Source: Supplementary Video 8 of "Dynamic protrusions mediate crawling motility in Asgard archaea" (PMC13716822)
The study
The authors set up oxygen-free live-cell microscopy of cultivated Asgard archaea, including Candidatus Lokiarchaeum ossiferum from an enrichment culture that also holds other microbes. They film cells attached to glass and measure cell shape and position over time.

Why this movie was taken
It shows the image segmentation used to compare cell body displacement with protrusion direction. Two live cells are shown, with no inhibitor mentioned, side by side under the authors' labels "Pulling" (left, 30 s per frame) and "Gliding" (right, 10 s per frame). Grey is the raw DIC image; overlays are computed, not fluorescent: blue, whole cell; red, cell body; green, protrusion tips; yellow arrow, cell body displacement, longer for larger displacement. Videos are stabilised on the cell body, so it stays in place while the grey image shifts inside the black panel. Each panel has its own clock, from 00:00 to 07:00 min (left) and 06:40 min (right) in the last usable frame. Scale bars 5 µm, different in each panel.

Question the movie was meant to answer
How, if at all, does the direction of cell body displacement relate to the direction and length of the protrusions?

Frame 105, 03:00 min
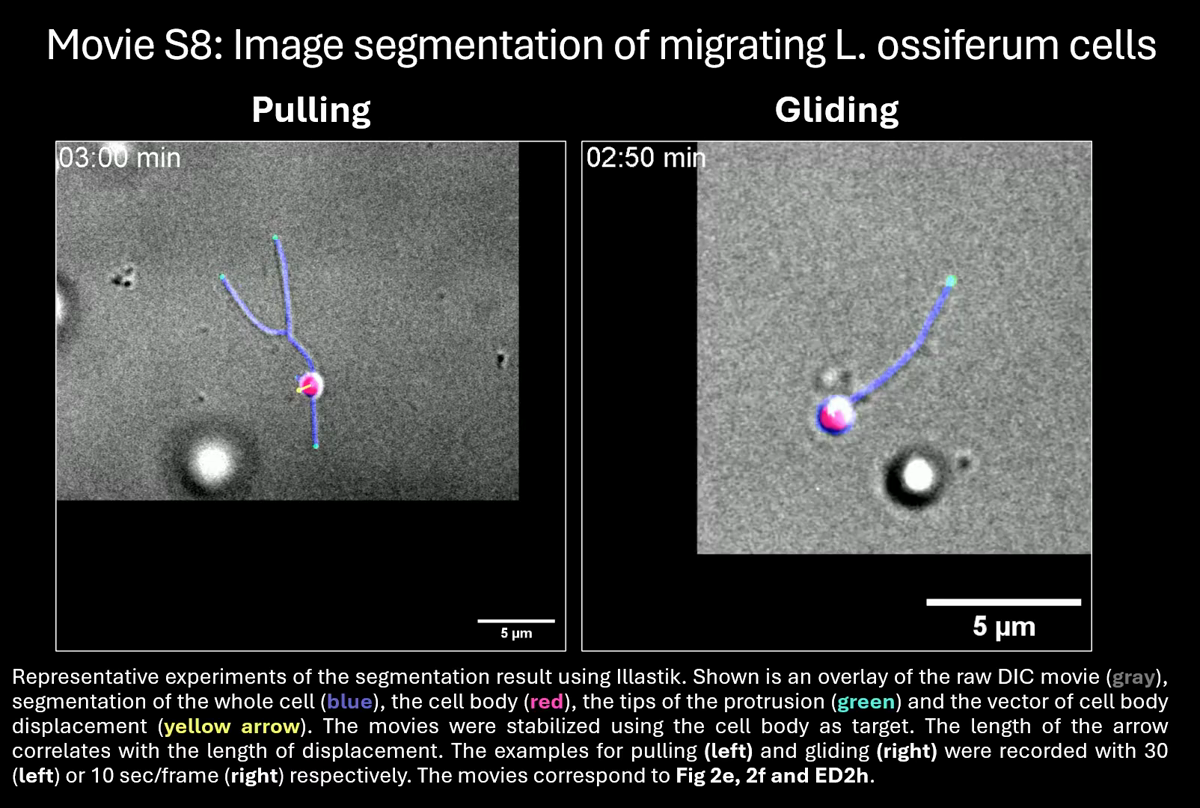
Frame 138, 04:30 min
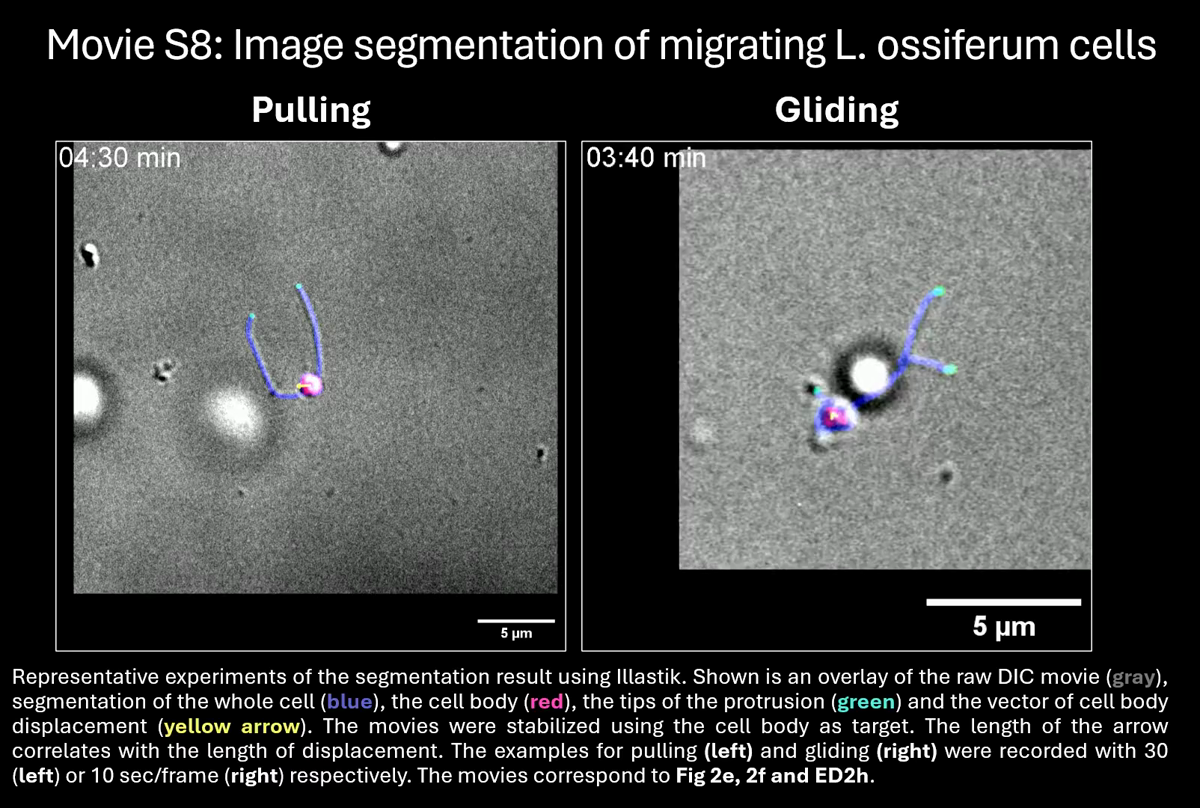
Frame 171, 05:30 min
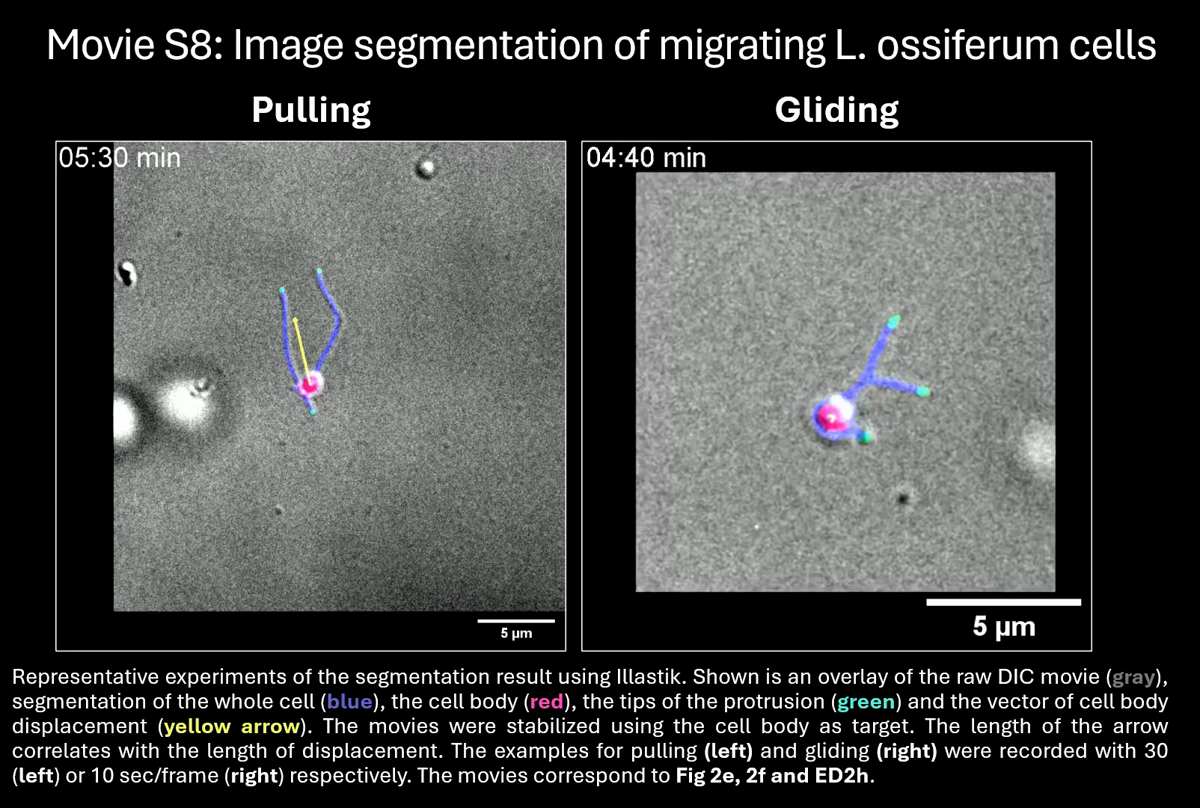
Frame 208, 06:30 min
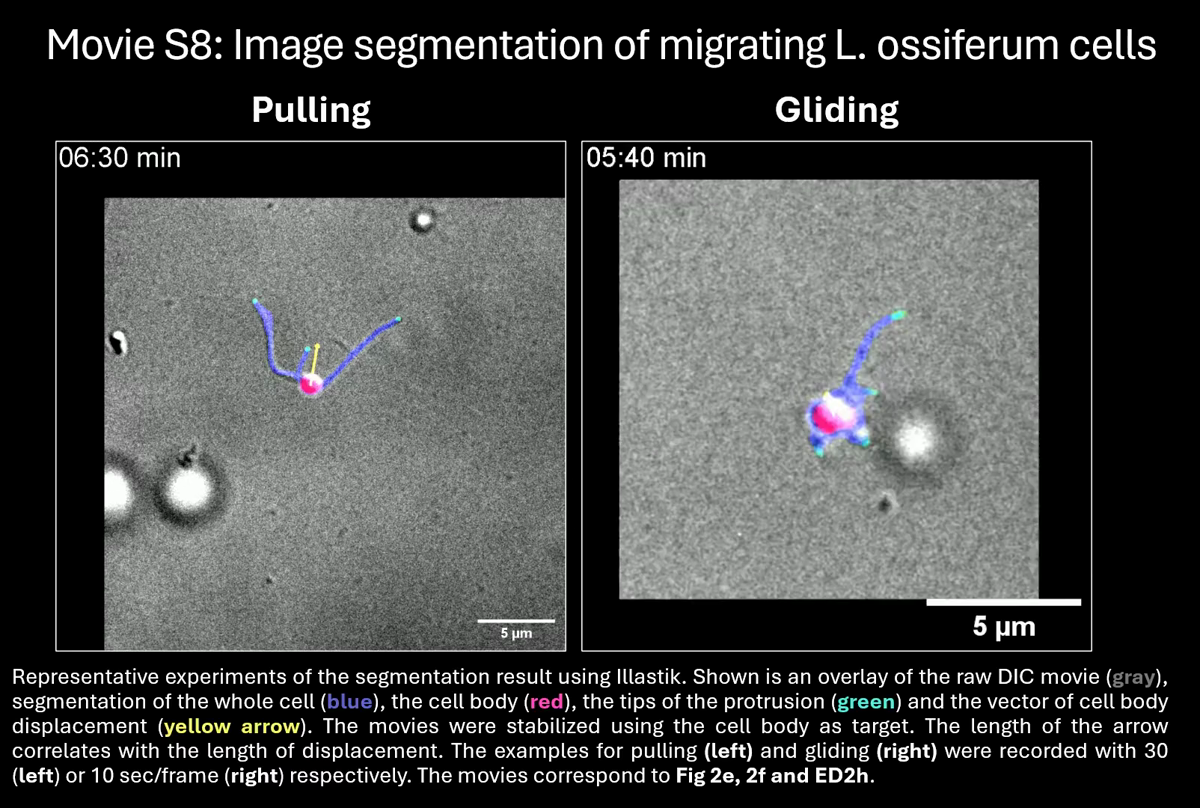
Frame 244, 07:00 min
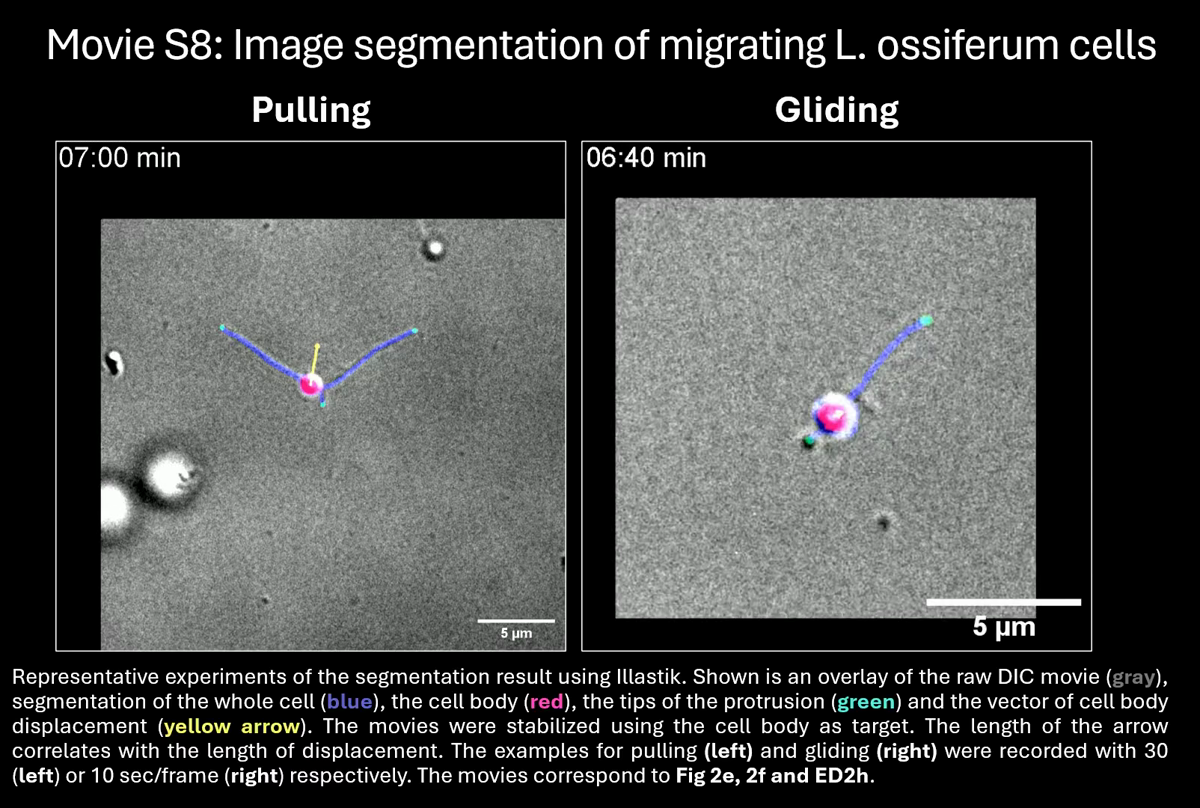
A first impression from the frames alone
Body reels in arm bases while the tips keep growing past stationary points on the shaft. Seen: from 03:30 to 04:30 the body travels up the fork's stem while the branch point holds still relative to debris and the branch tips keep advancing. From 05:00 to 06:30 bends in the arms play the same stationary role. This is not simple shortening toward an anchored tip: the arm is taken up at its base and extended at its end at the same time. Inference: adhesion along the shaft carries the load, with assembly or membrane flow outward at the tip and disassembly or uptake at the body. Actin turnover and membrane tension are both possible, and neither is labelled.

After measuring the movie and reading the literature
Archaeon hauls past fixed bend, tips still growing
In one of three crawling Asgard archaea checked, the cell body moved about 6.6 µm up a forked arm in two steps while a sharp bend in the arm stayed put on the glass and both arm tips kept growing outward, so it was not simply pulled toward stuck tips; what holds the arm was not tested.

What could not be tested comes first: no contact imaging, cutting or shaft marks exist in these movies, so adhesion and force are inferred. The full pattern rests on 2 of 2 hauling steps in 1 of 3 cells.

The authors describe this Fig. 2e cell as pulling: tips stick, leading arms shorten, the body follows. The finding says the tips advance while a shaft point stays still.

Video 6 shows the same cell raw, with debris fixed to about 0.2 µm. From S8 clock 03:30 to 05:00 the body moved 2.53, 4.12 and 0.37 µm. A sharp bend in the left arm moved at most 0.18 µm per interval. Both tips advanced in every interval, by 0.60-2.06 µm. The stem was used up while the arm beyond the bend grew from 2.59 to 7.21 µm. The authors' own tip marks, referenced to debris, agree within about 0.3 µm.

In the third interval the body rested while the tips grew, so growth does not need hauling. The body then passed the bend and left a tail ending 0.19 µm from it. That suggests attachment, but it is one event, and the tail also lies on the arm's old track.

Much went against the wider claim. The fork slid 2.50 µm in the interval just before, so it may be two arms zipped together. The left arm shortened overall from 10.35 to 7.31 µm, as the authors say. After 05:00 the right arm swung aside by more than 1 µm, no bend could be followed, and the next tail end lay 1.98 µm from the old bend.

Repetition is weak. In the gliding cell the fork moved about 0.5 µm while the body moved about 2.1 µm, but the tip hardly grew. In a mixed cell one step looks similar by eye. No inhibitor movie was opened.

The text I read does not report this. Growth kymographs were stabilised on the body, and alignment used only centroid-to-tip vectors. The article figures were not available. Anchored filopodia and soma hauling are known in animal cells. What is left as new is tip advance past a fixed shaft point during a pull in an archaeon, in one cell.

Side finding: identical images are labelled 30 s apart in Video 8 and 60 s apart in Video 6, so one label is wrong by a factor of two.

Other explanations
1. Tip-anchored adhesive spring (authors' reading), about 10% as the sole account of indices 7-10. For: net shortening 10.35 to 7.31 µm. Against: tips advanced 0.6-2.1 µm in the same steps. Attachment just behind an advancing tip is not excluded.
2. Whole arm slides forward along its own path, about 15%. For: old shaft within 0.28 µm (median) of new shaft in 12 of 18 arm-steps; no marks on the shaft. Against: total length not conserved; tail end left at K.
3. Slack shaft lying on glass, load elsewhere, about 18%. For: no force measurement; tail end lies on the old shaft anyway. Against: bend stayed sharp during the jump.
4. Stabilisation or segmentation artefact, about 2%. Raw Video 6 shows the same geometry.
Separate question, the nature of the fork: a sliding zipper of two side-by-side arms, about 40%. For: 2.50 µm slide in 6 to 7, and the arms join the body separately at 9. Against: fixed in 3 of 4 intervals.

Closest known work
Nearest opened: PMC13716822 (source), the same cell described as pulling by leading protrusions with shortening. Left as new: during 2 hauling steps the tips advanced and a shaft bend stayed fixed, so shortening is net of base loss and tip gain.
PMC11790904 (opened, keyword passages): migrating neurons extend a leading process, then the soma translocates; traction at the growth cone, tension-triggered rear actomyosin. Same: arm extension plus body hauling. Differs: alternating steps, animal cell.
PMC2910478 (opened, keyword passages): filopodia can be anchored by focal complexes; adhesion proteins on stationary filopodia. Same: anchored thin protrusions. Differs: animal cells with lamellipodia.
PMC9834061 (opened, keyword passages): L. ossiferum branched protrusions with actin filaments; no live motility in the passages read.
PMC4167701, PMC6345628 (not opened): filopodia shaft adhesions. PMC3062553 (not opened): adhesion release near the soma of migrating neurons.

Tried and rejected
Automatic debris matching in the stabilised S8 panel gave poor matches; replaced by raw Video 6 and hand-guided cluster positions. The gliding-panel dot tracker jumped at frames 112, 118 and 148; those frames were ignored. Pure sliding with conserved arm length was judged unlikely because length varied 7.3-10.4 µm. A stabilisation artefact was rejected with Video 6. Not usable: the Video 6 phase-contrast pulling cell (no trackable bend) and the second mixed cell (changed shape too much per frame).

